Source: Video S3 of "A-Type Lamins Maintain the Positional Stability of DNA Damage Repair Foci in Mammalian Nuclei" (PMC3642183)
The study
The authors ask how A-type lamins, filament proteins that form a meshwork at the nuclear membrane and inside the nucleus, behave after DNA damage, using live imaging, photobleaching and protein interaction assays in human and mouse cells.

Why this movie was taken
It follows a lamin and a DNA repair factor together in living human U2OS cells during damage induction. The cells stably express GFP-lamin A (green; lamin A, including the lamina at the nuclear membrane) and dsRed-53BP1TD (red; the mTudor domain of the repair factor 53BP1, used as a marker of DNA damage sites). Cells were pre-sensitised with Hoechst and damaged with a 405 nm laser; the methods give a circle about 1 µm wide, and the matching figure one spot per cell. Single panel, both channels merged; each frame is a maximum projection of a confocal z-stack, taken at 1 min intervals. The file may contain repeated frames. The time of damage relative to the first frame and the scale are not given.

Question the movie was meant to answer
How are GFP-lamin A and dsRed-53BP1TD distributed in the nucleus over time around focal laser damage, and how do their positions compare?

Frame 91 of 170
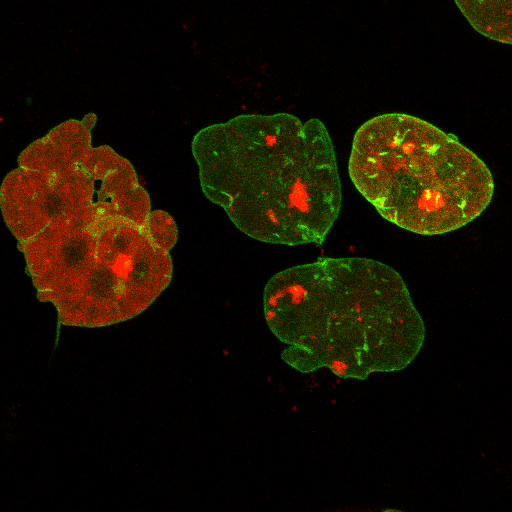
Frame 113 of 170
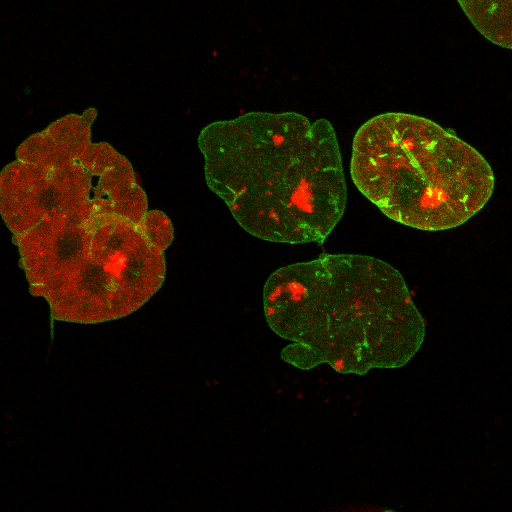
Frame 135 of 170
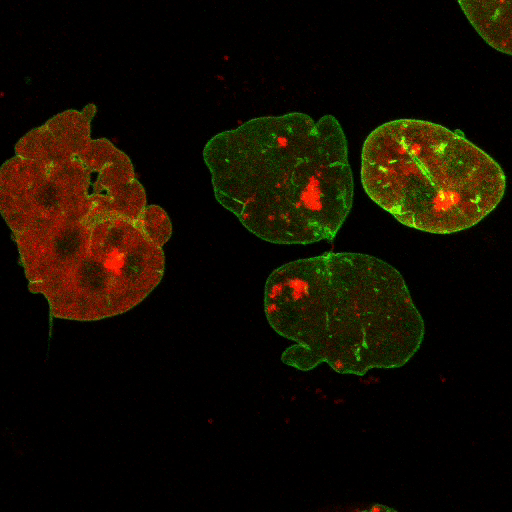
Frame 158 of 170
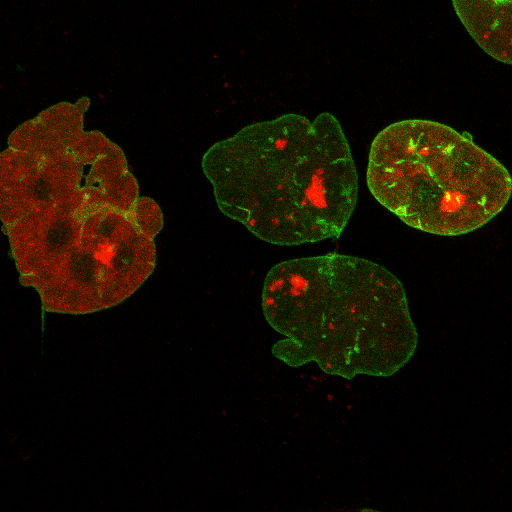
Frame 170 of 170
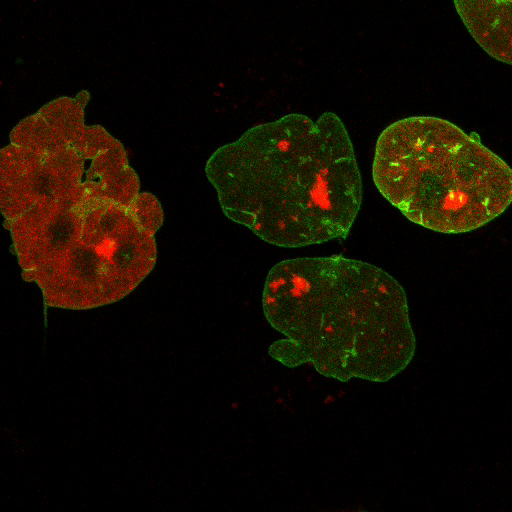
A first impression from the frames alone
Transient straight paired lamin A band switches on and off within minutes. Seen: no band at frame 91. A line is present at 92, a clear straight double band from 97 to about 141, a single thin line by 155-158, and nothing at 160. The other lamin streaks in this nucleus stay in view at both switches. Paired walls fit an envelope groove or tubule (inference). The speed, straightness and reversibility suggest an external force, such as an actin cable or microtubule bundle, rather than lamin assembly. The background does not mention such an event.

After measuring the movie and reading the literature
A nuclear-surface crease that comes and goes
In one of four laser-damaged cells a straight bright lamin line crosses the nucleus within about two minutes, stays for roughly 38 minutes and then vanishes, most likely a temporary crease in the top or bottom of the nuclear envelope, with no shown link to DNA repair.

What could not be tested comes first: there are no z-stacks, no actin, microtubule or membrane label, and no undamaged lamin movie. Cause and any tie to damage are therefore open.

The observation itself holds, in 1 of 4 irradiated nuclei. In the rightmost nucleus a straight GFP-lamin A line is faint from about frame 80, partial at 92, full at 94, still present at 158 and gone at 159. Contrast over its flanks goes from 1.14 +/- 0.07 to 2.82 +/- 0.33. Because the file repeats frames (99 distinct images of 170), this is about 38 minutes at the stated interval, not 67. Two walls are clear at first and later merge.

What is it? The paper's own Fig 1B gives the best clue. At 60 min the merged projection contains the band, while the single GFP slice beside it does not. The line therefore probably lies above or below the slice, as a surface crease would. In Video S4, one other nucleus, straight lines also fade and return among many fine surface folds, and Fig 1C prints one at 60 min that is missing at 85 min. The passages read mention neither.

Is the switching real? A projection can lose a crease when it leaves the imaged depth. At onset the neighbouring nuclei change only 1-2% in GFP, and earlier brightness dips brought no band, which favours a real change of shape. Evidence against that reading: at loss the neighbours brighten by 7-12%; a lamin hook beside the band dims at onset and returns at 158; band contrast falls when the hook or the neighbours brighten (r=-0.64 and -0.32). Yet the band stays absent after the neighbours dim again. I put real-time formation and flattening at about 65%.

An external force is not shown. Lamin A/C indentation marks along actin cap fibres are published (PMC5730574), so an actin cable is possible. Passive buckling is equally so: nuclear wrinkles that come and go in untreated live cells are the nearest known case (PMC13650492). Damage-linked, microtubule-driven shape fluctuations are also known (PMC13751303). A repair tubule between two 53BP1 foci is unlikely: red signal does not follow the band, the line runs on past the foci, and 3 of 4 irradiated nuclei lack it.

So this is a real example of a known kind of event, visible but unremarked in the source figures. Only its setting is new. It is a mild reminder that surface folds can pass for intranuclear lamin structures in maximum projections.

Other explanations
1. Depth sampling alone (crease there throughout, moving in and out of the stack): about 25%; a part in the disappearance is more likely than not. FOR: from frames 154 to 159 GFP in the three neighbour boxes rises 7-12% as the band goes (red only about 1-2%); the hook dims at onset and returns at 158; during the on-period band contrast falls when neighbour GFP rises (r=-0.32; no circular shift as strong, few shifts, smoothed series) and when the hook brightens (r=-0.64, p=0.06). AGAINST: from 91 to 94 neighbour GFP changes only 1-2%; brightness dips beyond 3% at frames 51-55 brought no band (1.11-1.21); neighbour GFP is back near its earlier level at 164 while the band stays absent (1.16). Brightness is only a proxy for height.
2. Lamin filament assembly in the nucleoplasm: about 5%. AGAINST: paired walls, speed, length, absence from the printed slice, and the paper's FRAP showing most nucleoplasmic lamin A immobile over about 1 min.
3. A repair-related envelope tubule between two 53BP1 foci: about 4%. FOR: alignment with both foci in this one nucleus. AGAINST: tail runs on, no red change with the band, 3 of 4 irradiated nuclei in the field lack it.
4. Splice, scan or display artefact: about 1%. AGAINST: one nucleus only, graded onset, also in Video S2 and Fig 1B.

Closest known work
Nearest: PMC13650492 (opened, passages): live Halo-lamin B1 imaging shows nuclear wrinkles, inward envelope folds, appearing and disappearing in untreated MCF10A, without rupture or DNA damage. Same: reversible lamina lines in live projections. Left as new: only the setting (GFP-lamin A, U2OS, after laser damage) and the approximate 2 min onset of one straight line; no mechanism.
PMC5730574 (opened, passages): lamin A/C indentation marks along actin cap fibres on the apical face after 60 min stretch. Same: linear lamin marks on the surface. Differs: actin labelled, stretch, no minute-scale loss.
PMC13751303 (opened, passages): cisplatin damage gives transient microtubule-driven nuclear shape fluctuations. Differs: measured at the nuclear outline with H2B.
PMC12174318 (opened, passages): microtubule-linked envelope invaginations, some longitudinal, in BRCA1-deficient cells under PARP inhibition; fixed lamin B1; cites Shokrollahi 2024 repair tubules, not opened.
PMC9243388 (abstract only): review separating tubules from folds.
PMC4258653 (Versaevel 2014): could not be opened.

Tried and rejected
Splice test: frame differences show only duplicate frames. Focus-jump test by block correlation of the other nuclei: uninformative, as their own motion and deformation dominate the dips. Neighbour brightness as focus proxy: little change at onset, 7-12% at loss. An argument in my first draft, that the bright excursion at 62-68 brought no band, is withdrawn: brighter frames go with less band, so it tested the wrong direction; the dips at 51-55 are the proper test. Automatic ridge score in Video S4 falls from 1.5-1.9 (frames 1-29) to about 1.2 (33-41) and returns to 1.5-1.7 (49-57), but the detector can pick other folds. A 53BP1 change along the band: none that follows it.

